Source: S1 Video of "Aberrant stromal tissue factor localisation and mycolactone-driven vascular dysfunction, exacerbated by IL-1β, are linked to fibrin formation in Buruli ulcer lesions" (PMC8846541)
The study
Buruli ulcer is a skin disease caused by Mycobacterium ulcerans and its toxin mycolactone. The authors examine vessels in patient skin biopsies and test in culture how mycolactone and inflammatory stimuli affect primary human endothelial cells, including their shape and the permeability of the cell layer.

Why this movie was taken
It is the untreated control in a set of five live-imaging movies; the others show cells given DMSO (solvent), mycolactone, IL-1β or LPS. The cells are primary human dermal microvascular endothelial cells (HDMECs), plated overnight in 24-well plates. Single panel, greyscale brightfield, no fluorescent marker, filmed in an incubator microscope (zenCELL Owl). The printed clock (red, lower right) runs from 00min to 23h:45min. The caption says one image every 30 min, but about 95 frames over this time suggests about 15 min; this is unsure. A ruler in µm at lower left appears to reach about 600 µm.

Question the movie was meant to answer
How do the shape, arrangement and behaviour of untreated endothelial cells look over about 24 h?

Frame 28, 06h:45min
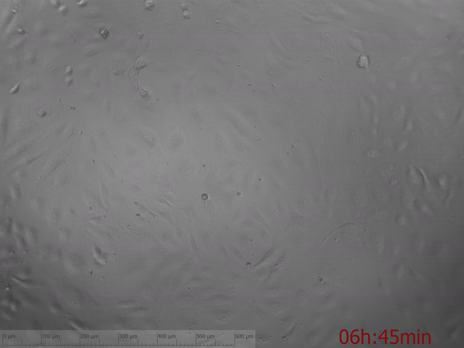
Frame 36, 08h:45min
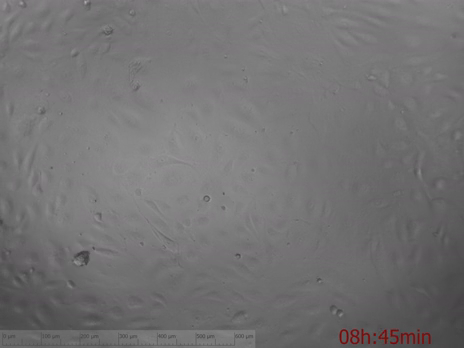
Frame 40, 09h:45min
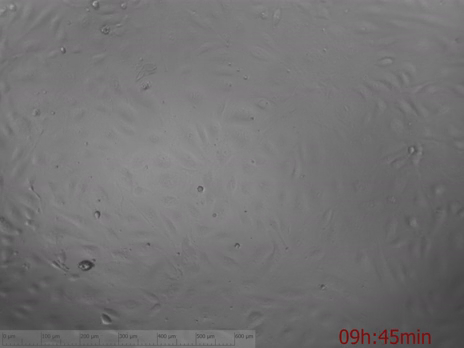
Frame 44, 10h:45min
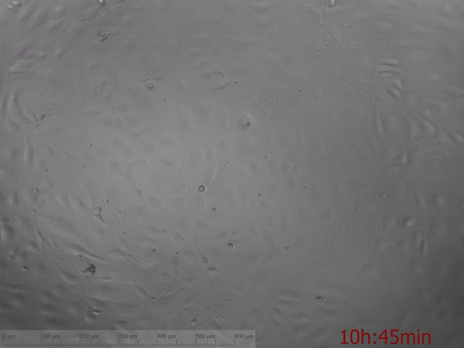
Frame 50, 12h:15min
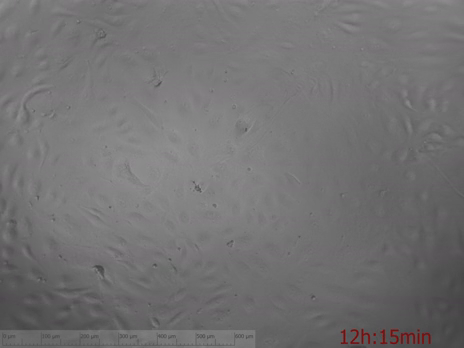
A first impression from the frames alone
All three dark-ball deaths may follow a visible early phase lasting about two hours or more. Seen: where the first ball forms at 8h45, a broad, faint, granular dome is present at 7h15 to 8h30 and probably from about 6h30. The second cell is a rough, tapering body from about 12h, before its 14h collapse. The third is raised and loosening from about 13h, before collapsing at about 18h15. The notes stress the abrupt collapse, but the frames suggest a longer commitment period. Inference: loss of spreading and a roughened surface may predict death before blebbing starts. With only three cells, picked because they died, this is a hypothesis.

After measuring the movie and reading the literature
Some dying vessel-lining cells change shape hours earlier
Among seven sudden cell collapses followed in films of human vessel-lining cells, some came after roughly two or more hours of visible shape change and others with almost no warning, and the early look was a poor predictor because most cells that stood out just as strongly did not collapse.

The result against the idea comes first. If a raised, granular look predicted death, cells standing out that way should usually collapse. They do not. In the control, 5 of 293 windows that stayed above the 90th percentile of local contrast for 1.75 h were followed by a lasting dark object, against 9 of 1588 other windows; DMSO and LPS gave 3 of 291 and 2 of 254. This screen missed one of four known long-lead collapses, and contrast is only a proxy for granularity, so it is a rough test.

The observation itself is partly right. The first reader named three untreated cells. At the 90th percentile all 3 of 3 stand out for at least 2 h before collapse; at the 95th, 2 of 3 do. The second cell is clean: faint until about 11h45, then retracting into a tapering body and collapsing at 14h00. The third is raised for about 5 h, but on a dark body already there, which may be debris. The first depends on the threshold: 2 h or 30-45 min. Its dome is a long-standing feature that also stood out earlier and faded again; obvious retraction comes only in the last two frames.

A fourth control collapse, at 22h15, had no comparable warning. In LPS one collapse had about 1.75 h by both eye and contrast (90th percentile only), one had about 3 h by eye but little by contrast, and one had none. Over all seven, 4 of 7 have a long lead by contrast at the 90th percentile, 2 of 7 at the 95th, and 4 of 7 by eye, though not the same four.

Individual look-alikes had other fates: two became beads, one LPS cell divided and one control cell flattened again.

The best reading is ordinary background death with a variable loss of spreading beforehand. The same order, contraction then blebbing, is reported in statin-treated senescent endothelial cells, and earlier shape carries fate information in other cells. What remains new is only the variable lead in untreated dermal endothelial cells. Apoptosis, commitment time, cause and senescence are untested. The source paper shows only endpoint stills of this imaging (Fig 5D) and endpoint viability in another cell type (S3C Fig).

Side result: the mycolactone and IL-1β video files hold the same recording, which anyone reusing them should know.

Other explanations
1) Granular domed look specifically predicts dark-ball death: about 5%. For: 4 of 7 collapses have long leads, and control windows show a small excess (1.7% against 0.6%). Against: over 98% of high-contrast windows are not followed by a dark object in that time; an LPS granular flat cell divides at f26; two raised granular cells (control f42, DMSO f53) bead instead; a control cell near (163,128) rises at f66-68 and flattens by f71.
2) Attached or engulfed debris makes part of the lead: about 30% for cell 3. For: dark body present beforehand. Against: none seen at cell 2 or LPS f86.
3) Mistracking or replacement: about 5% for cell 2, about 25% for cell 1 before f20.
4) Focus or drift: below 5%; ring comparison is within the same frame and neighbours do not change.
5) Mitosis: unlikely for cells 1-3, which stay as dark ragged bodies without daughters; it does explain the LPS f21-25 round cell.

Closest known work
PMC10742095 (opened), nearest: bright-field time-lapse of simvastatin-treated senescent HUVECs; cells contract, lose contact, then bleb and stop; caspase-3/7 signal only after detachment. Same: endothelial, shape loss before blebbing. Differs: drug-induced, with reporter. What is left as new here is small: untreated HDMECs, and leads ranging from about none to hours across 7 cells.
PMC6994697 (opened): quantitative phase imaging of induced death in prostate lines, with features from up to 10 h before death used to classify death type.
PMC3880260 (opened): tracked lymphocyte area predicts division or death beforehand.
PMC10563152 (abstract only): label-free apoptotic body detection.
PMC12384366 (abstract only): contraction, spines and blebbing in induced HeLa apoptosis.

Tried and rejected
First forward screens (92, then 46 control and 36 DMSO tracks) were mostly debris and folds and missed cell 1. A second one was rejected because its rules excluded known collapses. The final one was tested on known cases: it found cell 1 (just below the 90th percentile from f28, above from f29), cell 2 (from f49, but not from f50) and LPS f62, correctly gave no collapse for the beading cell, and missed LPS f86, so its hit counts are lower bounds. My first draft said cell 1's contrast had no trend and a 30-45 min lead; a check shows 2 h at the 90th percentile, so that was corrected. The a check dark-object detector mixes in mitoses and debris. LPS dark body at f27 could not be traced to a cell in place and was left out. Sorting by eye was not blind. First script failed on a missing module.

